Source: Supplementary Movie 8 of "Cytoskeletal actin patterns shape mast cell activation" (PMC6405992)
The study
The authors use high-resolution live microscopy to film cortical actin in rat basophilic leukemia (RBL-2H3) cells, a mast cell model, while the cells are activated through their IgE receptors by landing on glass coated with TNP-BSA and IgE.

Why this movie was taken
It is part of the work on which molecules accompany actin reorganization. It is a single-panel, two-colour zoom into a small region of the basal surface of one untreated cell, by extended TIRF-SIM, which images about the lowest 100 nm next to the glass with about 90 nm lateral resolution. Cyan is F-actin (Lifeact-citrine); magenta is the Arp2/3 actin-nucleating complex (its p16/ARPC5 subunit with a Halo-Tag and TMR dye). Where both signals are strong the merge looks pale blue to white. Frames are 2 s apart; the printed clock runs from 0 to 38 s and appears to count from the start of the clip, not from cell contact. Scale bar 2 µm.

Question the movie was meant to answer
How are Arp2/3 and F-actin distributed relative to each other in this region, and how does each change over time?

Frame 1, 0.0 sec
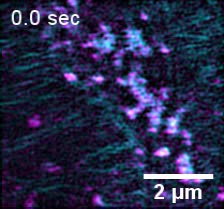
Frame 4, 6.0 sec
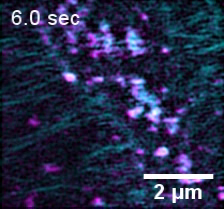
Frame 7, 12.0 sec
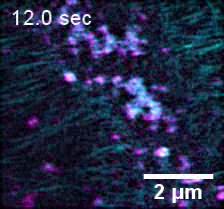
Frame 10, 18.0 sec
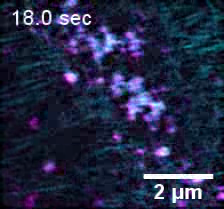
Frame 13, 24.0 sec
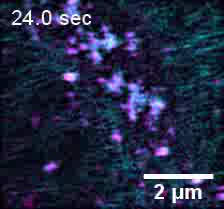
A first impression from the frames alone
Assembly and loss may drift in one direction through two separate networks, as a slow succession among sites that stay put. Seen: in the upper mesh, the F-actin-rich mass farthest from the isolated bright punctum fades first (by about 14 s), the middle mass is strongest at about 16-28 s, and the mass nearest the isolated punctum is strongest at the end (34-38 s). In the band, the lower end dissolves first (0-14 s), a patch lights up beside the upper end at 16-18 s, and the next punctum farther out enlarges at 36-38 s. Faint spots below the isolated punctum appear from 24 s, on the same side. The net shift is roughly 1 µm over about 30 s, while individual puncta barely move. Inference: one slow excitable zone or a weak signalling gradient may cross both networks, igniting sites in turn and leaving exhausted ones behind. The notes treat handover as one isolated pair. Known from the cited RBL-2H3 work: waves can be built of fixed Arp2/3 puncta. One small region cannot exclude chance or slow movement out of the TIRF layer.

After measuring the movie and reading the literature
Actin patches hand over inward, as already reported
In one small region of one activated mast cell, actin-building spots that barely move fade on the outer side while others light up on the side facing the cell centre, which is a close-up of the slow inward closing of the actin ring that the paper already describes and plots.

Two tests the reader's mechanism needs, a membrane-height control and a signalling reporter, cannot be run on this clip. The drift itself is real but rests on one small region of one cell.

In 2 of 2 networks, and in both actin and Arp2/3, brightness is lost on the right and gained on the left over 38 seconds. The brightness centre of each network moves left at 14-22 nm/s, more than shuffled blocks allow. With coarser blocks the band still passes but the upper mesh alone does not (p 0.12 and 0.06), and the birth-versus-death test is not significant. The shift is about 0.4-0.7 µm, less than claimed.

The spots themselves hardly move: tracks average below 1 nm/s. Late dimming is present, but isolated spots stay bright and new sites brighten beside fading ones, so dimming alone does not set the direction.

Wider views explain it. In Movie 6 a ring of patterns around an actin-poor centre closes at about 10-12 nm/s on left and right while 816 tracked Arp2/3 spots show no net motion. Figure 3a places this region on the ring's right side; the last frame matches there clearly (r 0.57 against at most 0.42 for controls), though earlier frames do not beat controls. Left is therefore towards the cell centre. In a different cell, Movie 9, the ring shrinks at about 7 nm/s. A third cell, Movie 3, is mixed: over 49 seconds 3 of 6 slices go inward, 1 is flat and 2 go outward where the band dissolves. So inward drift is not visible in every half-minute window.

The paper already reports this. Patterns follow the wave in 35 of 35 cells, reassembly runs at 12 ± 4 nm/s, and Figure 3d shows this region under 'Pattern motion' with colours running from early on the right to late on the left. It notes limited migration over 10 seconds but does not say that the front advances over near-fixed sites. Fixed Arp3 loci forming apparent waves are, however, published for the same cell line (PMC11378572).

The reader was right about direction and about stationary sites. One front crossing both networks is well supported; that it is excitable or follows a signalling gradient is untested. That the two networks are stretches of one ring is inference. The finding is ordinary for this system; what remains is a small clarification.

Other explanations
1. Chance order of turnover among few sites, about 7%. For: coarse-block p up to 0.12, births/deaths not significant, Movie 3 mixed. Against: same direction in 2 of 2 networks and both channels, and the ring is known to close inward.
2. Bodily sliding of the network, about 3%. Against: tracks at 0.1-0.3 nm/s and near-zero image shift; same in Movie 6. Tracks favour stable spots and the linking step is short, so slow movers could be split.
3. Lift-off from the TIRF layer, focus or bleaching as sole cause, about 2%. For: late dimming (99th percentile red 201 to 148, green 174 to 129); no membrane marker in this clip, so the height test cannot be run. Against: isolated puncta (68,76) and (160,152) keep most signal and new sites brighten beside fading ones. The paper's CellMask sections (Supplementary Fig. 4), in other cells, are read by the authors as membrane staying basal, although the plane view in B looks dimmer in the centre.
4. Compression: visible blocks late, but red and green agree.
5. Excitable zone or signalling gradient (first reader): not a rival to the front itself, but an untested cause of it.

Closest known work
PMC6405992 (source, opened): same region, same inward progression; it does not separate fixed sites from moving ones over tens of seconds.
PMC11378572 (opened, passages), nearest other: in RBL-2H3 cells Arp3 puncta assemble and disassemble in sequence, 'resembled wavelike movement, but the individual loci did not move in their lifetime' (21 cells), and LifeAct puncta co-localize with them. Same: apparent waves from fixed puncta. Differs: recurrent cycles, not a single closing ring.
PMC5762918 (abstract only): fast mast-cell cortical waves with constrained lateral diffusion.
PMC5316839 (abstract only): Arp2/3-driven patterns in HeLa cells.
Left as new: only the explicit statement that the closing ring advances over near-fixed Arp2/3 sites.

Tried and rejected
Image-correlation flow: no bodily motion. Birth versus death test: not significant. Coarse-block shuffle: weak for the upper mesh. Template matching: both-channel search of the first frames inconclusive at 0.44; first local search returned nothing; local repeat for frame 1 gave 0.42 against 0.35 mirrored and 0.38 left, but the whole-cell search shows frames 1 and 10 no better than controls, only frame 20 clear. Movie 3 whole-band centroid: dominated by the lower band dissolving, so sliced. Movie 9 fixed-centre radius: fell then rose, replaced by a circle fit. Speeds from peak-time gradients rejected because of censoring. Vertical speeds in Movie 6 not trusted. Not runnable here: membrane-height control, Cdc42/FBP17/N-WASP reporter, perturbation.

